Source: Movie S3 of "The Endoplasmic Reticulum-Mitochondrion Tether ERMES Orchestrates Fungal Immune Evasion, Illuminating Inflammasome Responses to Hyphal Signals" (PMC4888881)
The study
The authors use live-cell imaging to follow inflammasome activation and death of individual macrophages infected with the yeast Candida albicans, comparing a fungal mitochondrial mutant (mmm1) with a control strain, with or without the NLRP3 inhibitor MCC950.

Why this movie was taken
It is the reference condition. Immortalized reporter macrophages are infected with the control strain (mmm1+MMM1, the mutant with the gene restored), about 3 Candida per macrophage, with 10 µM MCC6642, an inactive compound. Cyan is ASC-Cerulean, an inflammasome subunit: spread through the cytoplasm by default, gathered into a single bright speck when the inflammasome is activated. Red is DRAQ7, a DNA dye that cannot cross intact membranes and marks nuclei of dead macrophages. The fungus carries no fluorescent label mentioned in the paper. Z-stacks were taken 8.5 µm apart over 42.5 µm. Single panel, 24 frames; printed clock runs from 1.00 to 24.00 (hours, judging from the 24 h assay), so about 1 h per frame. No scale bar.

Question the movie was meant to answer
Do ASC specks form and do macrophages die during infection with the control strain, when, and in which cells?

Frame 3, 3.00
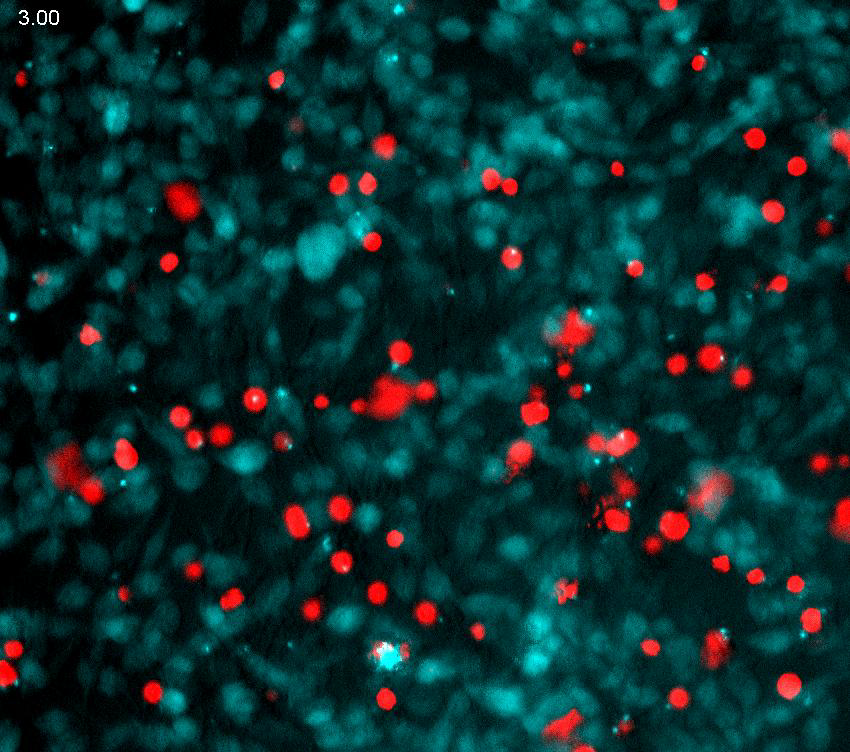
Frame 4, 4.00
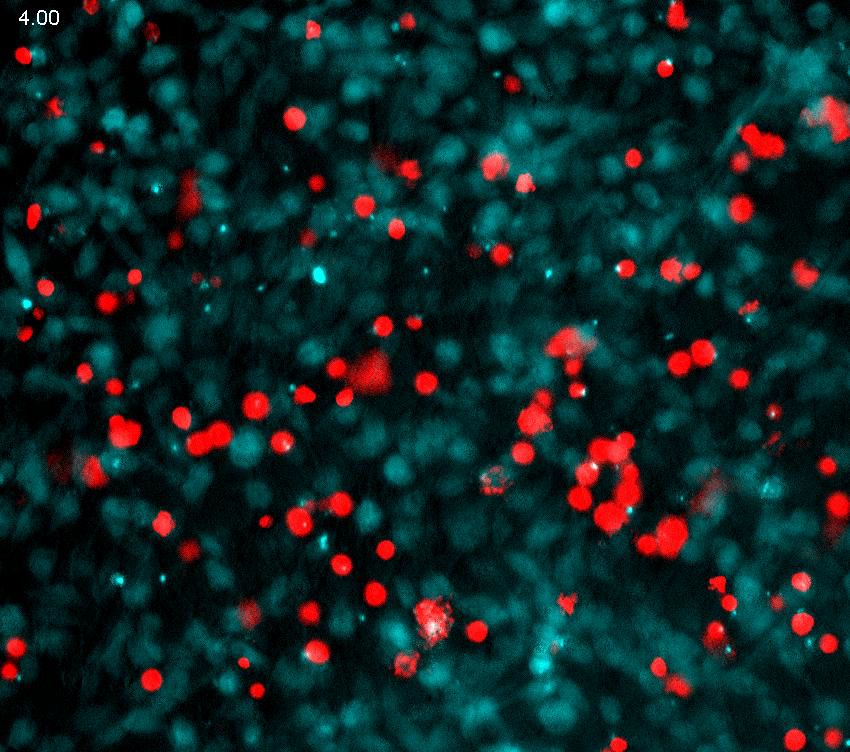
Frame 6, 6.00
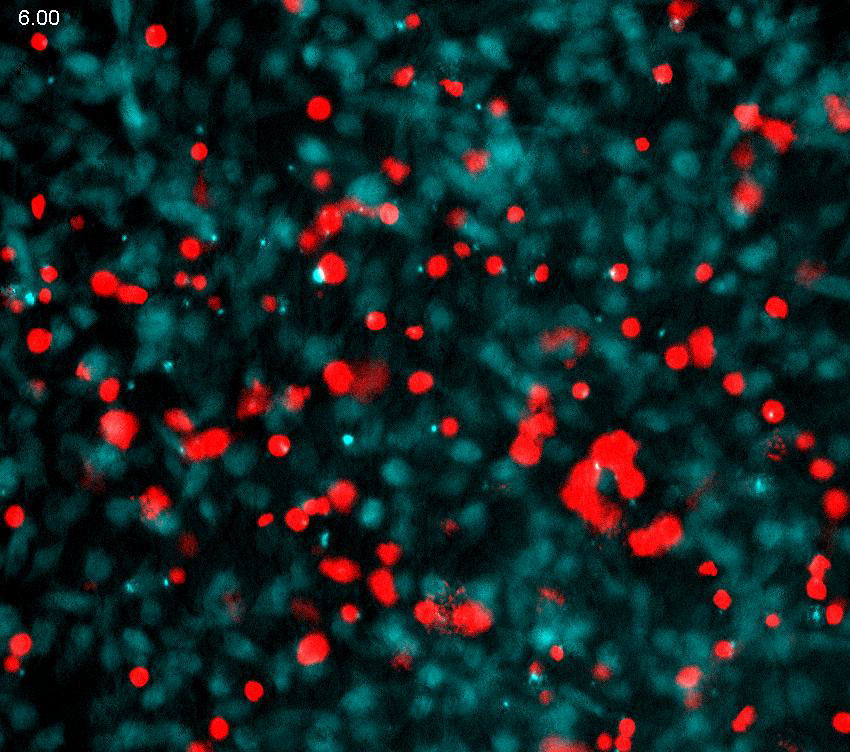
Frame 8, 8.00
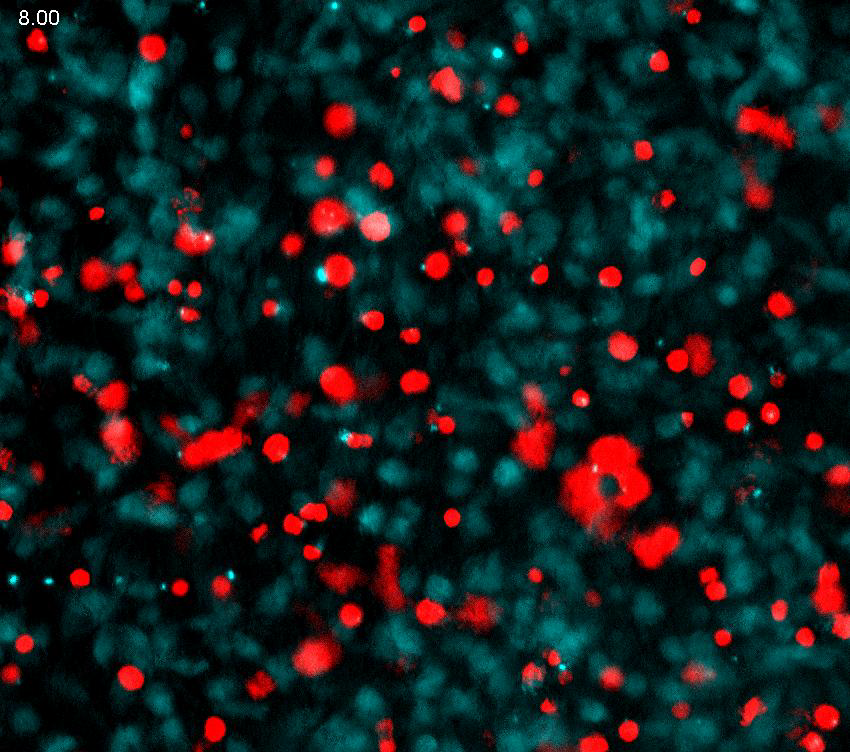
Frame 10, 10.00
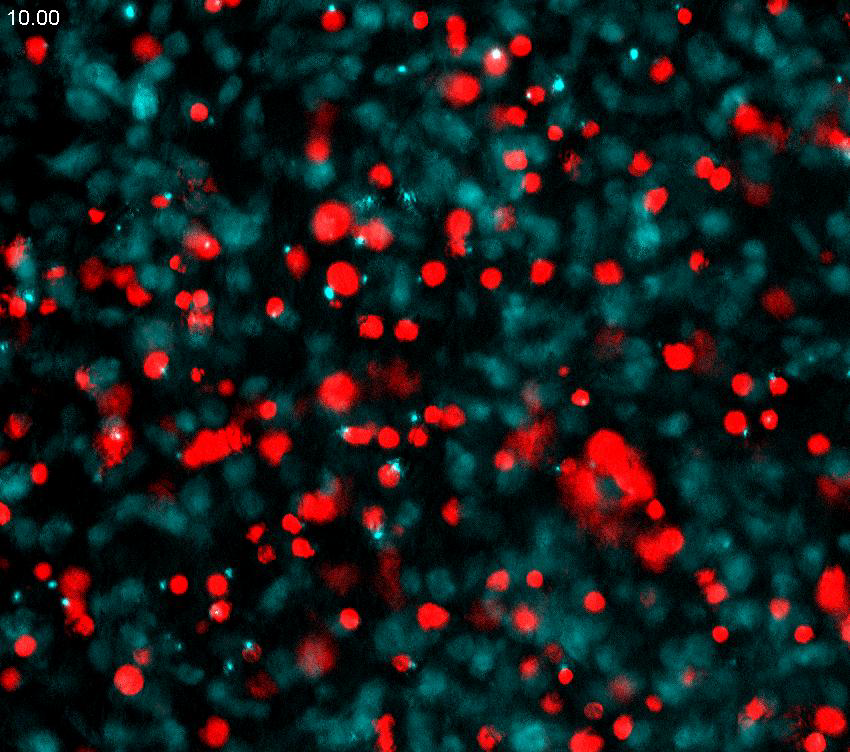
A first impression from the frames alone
A ring of nuclei becomes permeable together around a shared centre with only one or two ASC specks, as a multinucleated giant cell might. Seen: fragmented DRAQ7 signal and a few nuclei at hour 3 become a closed ring of nuclei at hour 4. By hours 6-9 the ring fuses into a thick annulus with one or two specks on its inner rim and diffuse ASC signal in the hollow. It later elongates and resolves into a few nuclei with a halo. Inference: one syncytium that shares cytoplasm would explain near-simultaneous dye entry with few specks, and would make one speck sufficient to kill many nuclei. Separate macrophages around a fungal clump remain possible, and nuclei may have moved into place.

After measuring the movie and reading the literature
Ring of dead macrophages, probably separate cells
In one spot of one yeast-infected culture, about seven dead macrophage nuclei form a ring by hour 4, but about four were already stained at hour 3 and two to five inflammasome specks lie among them, so separate cells dying close together explain it better than one giant cell, although cell borders cannot be seen.

What would decide between one giant cell and many is missing: no membrane marker, bright field or labelled fungus at this spot, and frames an hour apart. The verdict rests on timing, specks and optics of one ring in one of four ASC movies.

The ring is real. At hour 4 seven segmented nuclei, about eight by eye, surround a dark centre. None of 40 random layouts matched it, but the test was made after seeing the ring, passes in one of five frames, and dead nuclei are not crowded beyond chance. Chance alignment therefore remains a serious rival.

The giant-cell reading fits poorly. First, four nuclei in the ring area were already red at hour 3. They were not tracked one by one, and three or four others do appear within the same hour. Second, specks are not scarce for the number of dead nuclei. At a fixed threshold there are five, four and five at hours 3, 4 and 5, although only three, two and two are bright. Other sets of seven dead nuclei at hour 4 carry about three specks, range one to five, at that threshold. Third, the later 'fusion' is mostly display. Red saturates, edges at the ring soften from 40 to 17 while the field goes from 42 to 37, and discrete nuclei return by hours 13-16. The movie flattens planes 8.5 um apart, so contact in the image does not show shared cytoplasm. Diffuse ASC fills the hollow only at hour 6, at the level of living cells; a living macrophage above or below is my inference.

Other movies are compatible but do not prove the alternative. With NLRP3 inhibited, one U-shaped stack gains dead nuclei in turn over hours 11-16, with no speck seen by eye; it is not beyond chance in shape. One bright-field close-up of primary macrophages shows several dead cells among hyphal tangles at 3-6 hours. No closed ring appears in the three other ASC movies.

I favour separate macrophages dying near one another, probably round a fungal knot (about 70%). Staggered deaths, with and without specks, are already plotted in Figs 3 and 4. The knot itself is not seen. The searched text and figures viewed do not mention rings or giant macrophages; Figs S2-S7 were not opened. The nearest paper opened reports multinuclear macrophages after failed division around Candida hyphae, so a dying multinuclear cell is possible, at about 5%. What is new is only the shape of one cluster.

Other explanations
1) Chance alignment of unrelated deaths, about 20%. For: no excess crowding; ring test post hoc, 1 of 5 frames. Against: 0 of 40 random layouts at frame 4 reached 7 nuclei.
2) One multinucleated giant cell, about 5%. For: 3-4 nuclei newly stained in one hour; only 2 bright specks at frame 4. Against: 4 nuclei already stained an hour before; speck count ordinary for 7 nuclei; ASC in the hollow below the local median at frames 4-5 (weak, since ASC may leak from a lysed cell); no matching large bright cell noticed at frames 1-2 (by eye). Failed division after hyphal uptake does make large multinuclear macrophages.
3) Death spreading between neighbours, about 3%. Staged order fits; no excess crowding does not.
4) Halo is released DNA, about 2% as the main account. Broad red halo at hours 8-12; blur and saturation suffice, not excluded.

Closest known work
Nearest opened: PMC3430961 (read in full): in live imaging of J774.1 macrophages with C. albicans hyphae, 35.9% of 147 mitoses failed and daughters re-fused into large multinuclear macrophages, often in clusters. Same: Candida hyphae, clusters, multinuclear cells. Differs: no ASC, no ring, no record of how such cells die. PMC3387014 (passages): human blood cells gather round C. albicans over days. Differs: PBMC granulomas, no inflammasome. PMC8053999 (searched inside) and PMC7433900 (searched inside): no relevant passage on clusters or giant cells. Titles and openings only: PMC7184738, PMC12256248 (neutrophil swarms), PMC6904331 (extracellular traps). Two searches on specks in giant cells found nothing on the subject. Left as new: only the shape of one cluster of dead cells.

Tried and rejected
Crowding test: negative in every frame tested of this movie. Ring score: 1 of 5 frames, post hoc. Automatic hole finder: missed the visible frame-4 ring and found it only at frame 8, so its negatives in other movies count for little. Fall from 7 to 4-5 nuclei at frames 5-6: saturated nuclei merging in segmentation, not evidence of fusion. Speck threshold: 4 at frame 4 includes two faint peaks (58 and 44, against 183 and 167), so the count is threshold-dependent. Drift excluded after frame 3. Absence of specks in the S4 stack was judged by eye.

